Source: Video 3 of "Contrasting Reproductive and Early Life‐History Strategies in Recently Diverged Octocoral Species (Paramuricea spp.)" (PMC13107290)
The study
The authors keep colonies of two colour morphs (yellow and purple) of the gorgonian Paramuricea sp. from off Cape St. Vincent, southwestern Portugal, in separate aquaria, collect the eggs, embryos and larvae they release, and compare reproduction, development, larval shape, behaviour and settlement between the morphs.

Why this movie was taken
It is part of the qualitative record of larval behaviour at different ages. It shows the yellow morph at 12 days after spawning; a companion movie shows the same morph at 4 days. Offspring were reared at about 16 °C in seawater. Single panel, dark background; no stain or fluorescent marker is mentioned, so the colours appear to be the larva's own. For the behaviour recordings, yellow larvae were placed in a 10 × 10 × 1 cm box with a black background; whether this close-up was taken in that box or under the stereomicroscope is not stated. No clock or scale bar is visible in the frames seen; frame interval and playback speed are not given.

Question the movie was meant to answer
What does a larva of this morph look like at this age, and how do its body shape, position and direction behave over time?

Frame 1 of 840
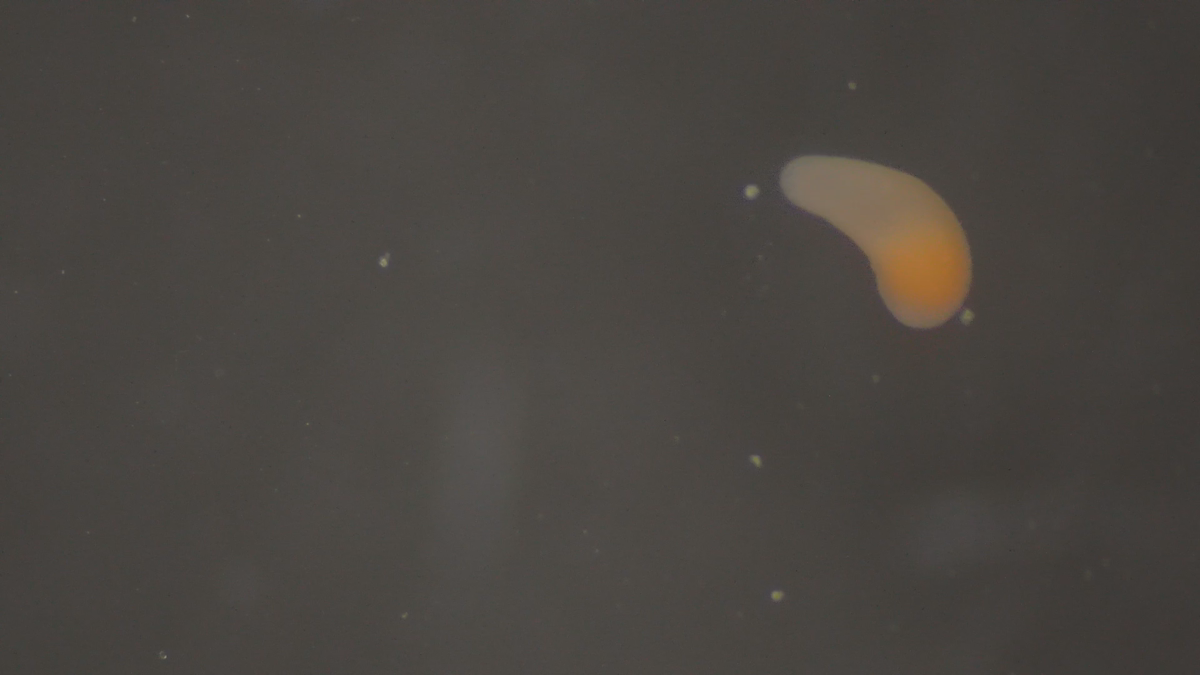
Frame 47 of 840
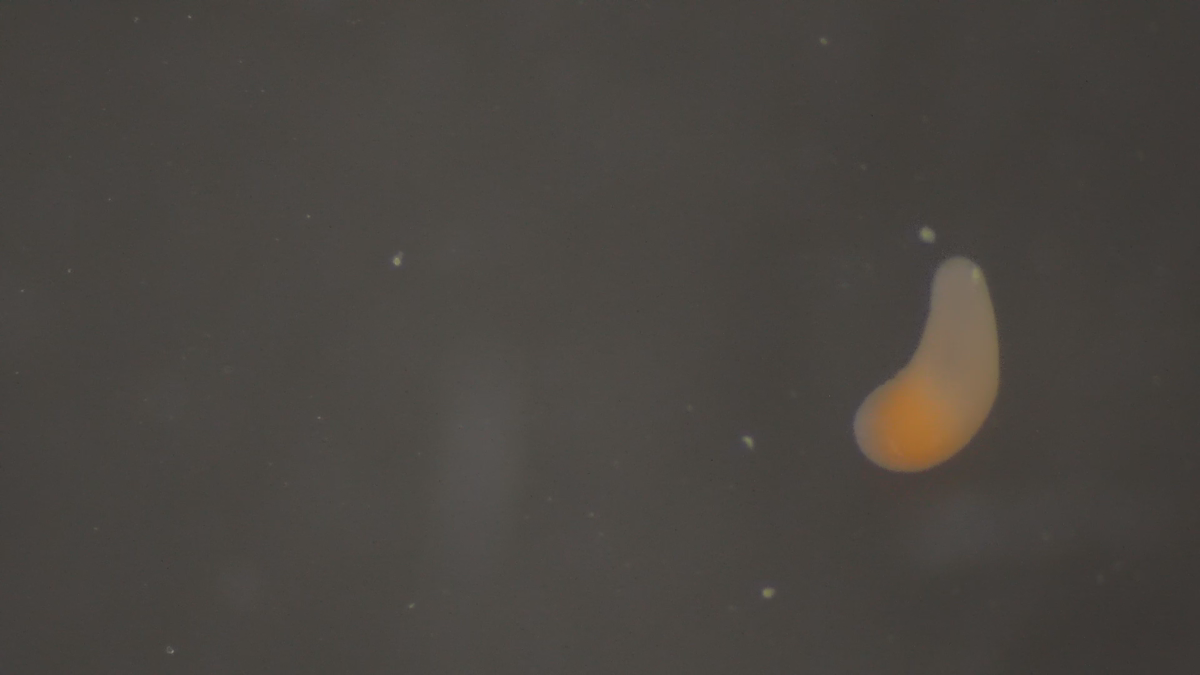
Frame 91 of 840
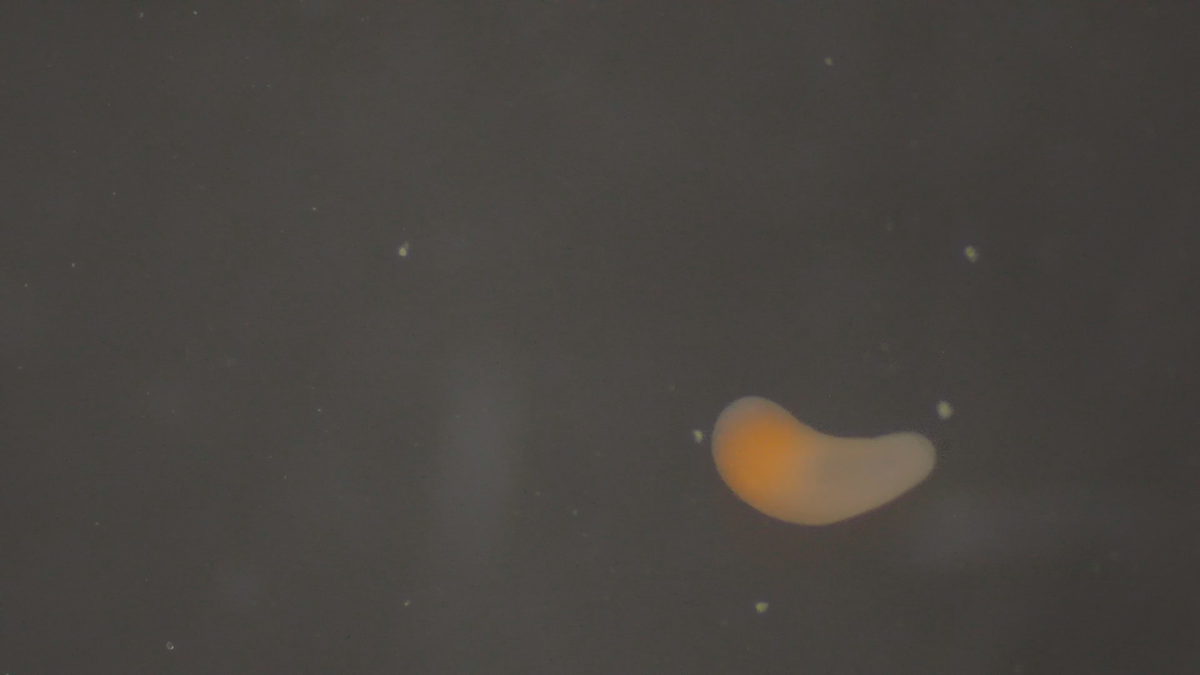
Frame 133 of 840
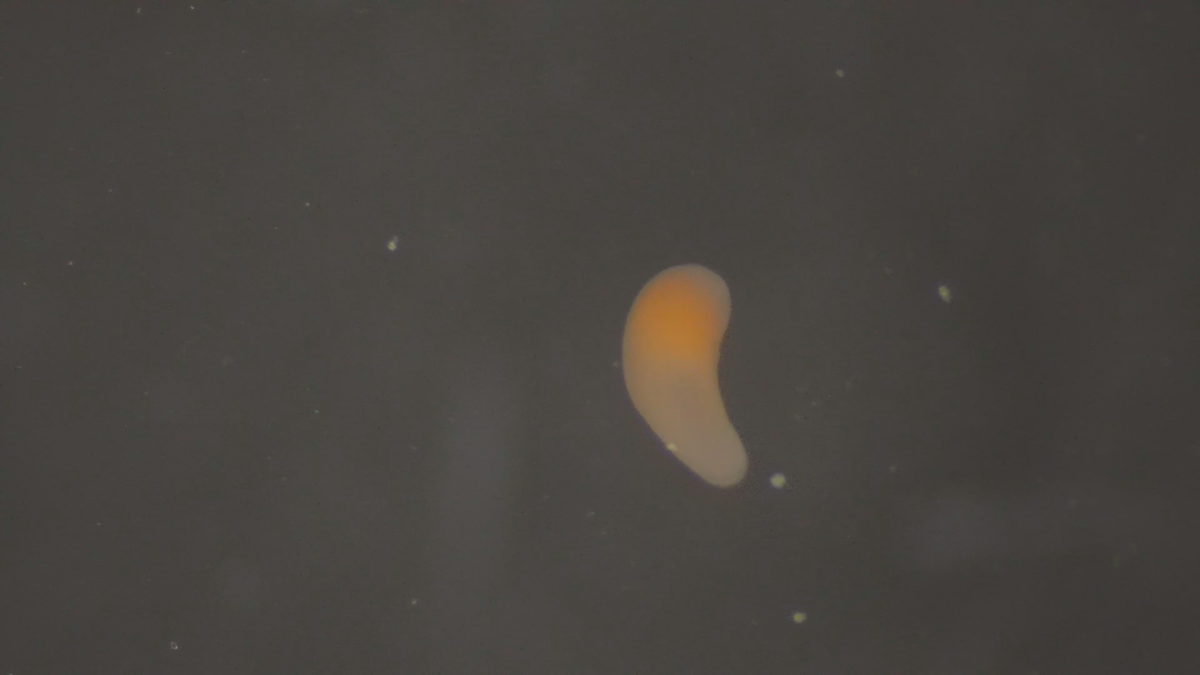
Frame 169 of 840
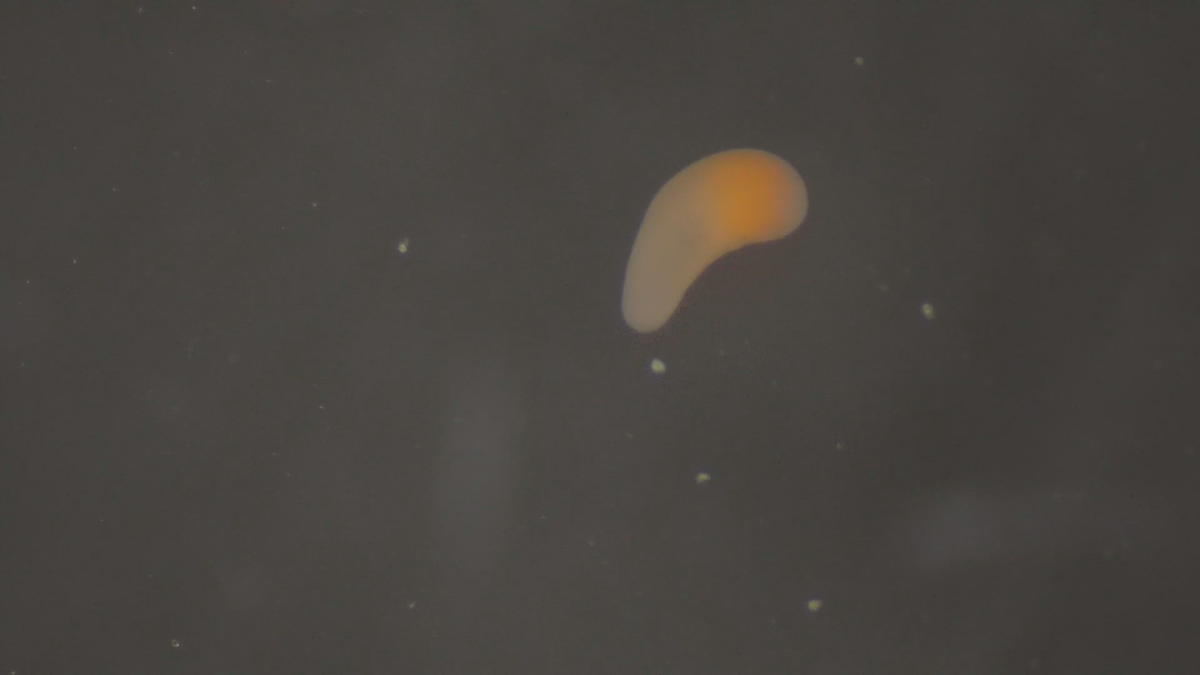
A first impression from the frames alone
The larva circles one way for about 3.75 laps, and its turn rate does not follow its body bend. Seen: the same flank stays inside throughout, with laps closing near frames 219, 451 and 675. The comma was at its deepest near the slowest turning (about 473-485) and shallower late, when the turn rate was normal. A body that steers like a rudder should turn faster when more bent. Inference: the turn is set mainly by unequal ciliary beating, a fixed left-right asymmetry or contact with a surface, and the bend is a posture rather than the steering. Such tight, lasting circling could hold a competent larva over one patch, or it could be a confinement artefact.

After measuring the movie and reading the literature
Bent coral larva swims in one-way circles
One 12-day-old yellow Paramuricea larva, bent like a comma with its hollow side always facing inward, swam about 3.7 laps in one direction, but its bend changed too little in this movie to tell whether the bend steers it.

What cannot be decided comes first: these movies do not show whether bend, cilia or a nearby surface makes this larva circle.

What is seen, in one larva: a 12-day-old yellow Paramuricea larva swims as a comma, wide orange end leading and hollow flank always facing the centre. Its axis turned 3.73 laps one way, closing at frames 217, 451 and 675, and the concave side stayed inward in 420 of 420 decoded frames. Debris drifts far more slowly than the larva swims, so the laps are its own.

Does turning follow bend? Skeleton midlines gave a false quarter-turn rhythm from the pixel grid, so I used a fit that recovers synthetic curves and ignores orientation. Turn rate is not related to bend (r = 0.36, p = 0.46 before the focus change; near zero after detrending). But the bend varied only about 5%, and a real rudder with the observed residuals could give r anywhere from -0.08 to 0.77. The null is therefore weak. The reader's key detail is wrong: at the slowest turning the comma was near its flattest, not its deepest.

I had also found that path curvature rises with body curvature (r = 0.61). That does not hold up: it is a shared slow trend and vanishes when detrended (0.11, -0.13, 0.13). In the first lap bend and turn rate even go opposite ways, and the path tightened around frame 500 with no change in bend.

Geometry still favours the curved body as a cause: path and body radii are of the same order, the concave side is always inward, and a crawling purple larva in Video 5 turned toward its concave side, though its heading lagged its bend. I put this at about 45%.

No other movie shows this orbit: 0 of 4. The only other yellow larva, at 4 days, made no lap, nor did the larva of Video 4. In Video 6 one of seven well-tracked blobs, a foreshortened purple larva, turned 1.8 times counterclockwise, as the paper describes for that morph. Yellow circling might be a flatter relative of this, but it went the other way on screen.

The paper reports zigzags for yellow and rotation for purple, and Figures 8, 9, 10 and 13 do not show yellow circling. Nematostella planulae swirl in place and non-rolling sperm circle. This is one more example of a known kind of movement. Handedness and settlement remain untested.

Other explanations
1) Unequal ciliary beating sets the turn, bend is posture (first reader), about 25%. For: no bend-turn link; quick recovery around frame 500 without bend change. Against: nothing direct; cilia are not resolved. The null is too weak to favour it.
2) Nearness to a surface or a shallow box blocks roll and flattens a helix into a circle, about 20% as main cause. For: edge sharpness stays near 7 outside the focus change at about 545-605. Against: no wall visible; depth unknown.
3) The circle is the flat form of the same axial rotation that purple larvae show when steep, about 5% as a separate cause, but compatible with 1 and 2. For: the foreshortened purple larva of Video 6; late shortening here at almost constant turn rate. Against: opposite sense on screen, and no roll in 420 frames here.
4) Rotating water or stage, or a tether, <5% together. Debris drift is mostly 0.1-0.5 px/frame against about 3.9 for the larva, and far debris does not rotate with it; specks sit near the tail but no thread is resolved.
Late shape change: tilt (length -12%, speed -27%, turn rate about the same) against contraction (width +4%): unresolved.

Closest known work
Nearest, passages read: PMC13499137, Nematostella planulae scored straight, turn, swirl, pause; locally confined swirl 22-23% in late planulae, suggested as environmental sampling. Same: confined circling of a cnidarian planula. Left as new: a held comma with the concave side inward through 3.7 laps in 1 yellow Paramuricea larva.
PMC4354980 (passages read): non-rolling mouse sperm swim circles whose direction follows which side is up, with waveform asymmetry as probable determinant of radius. Same geometry; a flagellated cell, not a larva.
PMC7054338 (passages read): Acropora palmata larvae spiral clockwise or counterclockwise on their own axis with little displacement, 12% of controls, up to 82% in leachate; it lists 'circular' among coral-larva swimming patterns in earlier studies.
PMC7581755 and PMC8340903, passages read: octocoral larvae mostly on the bottom; slight rotational movements and random trajectories; no bend-circle analysis in the passages returned.
PMC8479359 (abstract listing only, not opened): L-shaped versus spherical self-propelled swimmers.

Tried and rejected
My earlier statement that bend tightens the path and that speed and bend 'cancel' in turn rate is withdrawn: detrending removes it (speed link -0.69 to -0.42, 0.00, -0.05; path-curvature link 0.61 to 0.11, -0.13, 0.13). It was also unstable to smoothing over the whole movie (0.45, 0.33, -0.26). My earlier note that Video 6 shows no turns was wrong: tracking found one rotator.
Methods dropped: an arc fit that collapsed to closed circles; a check returned nothing; skeleton midlines gave a false quarter-turn rhythm from the pixel grid, kept only for laps; an early slice fit was noisy. Bend values for Video 4 in a check jump in sign and size and are not used; only its axis angle is. Frames 545-605 lie in a focus change and were left out of the bend tests for frames 31-543. Holding position over a patch is not testable here.

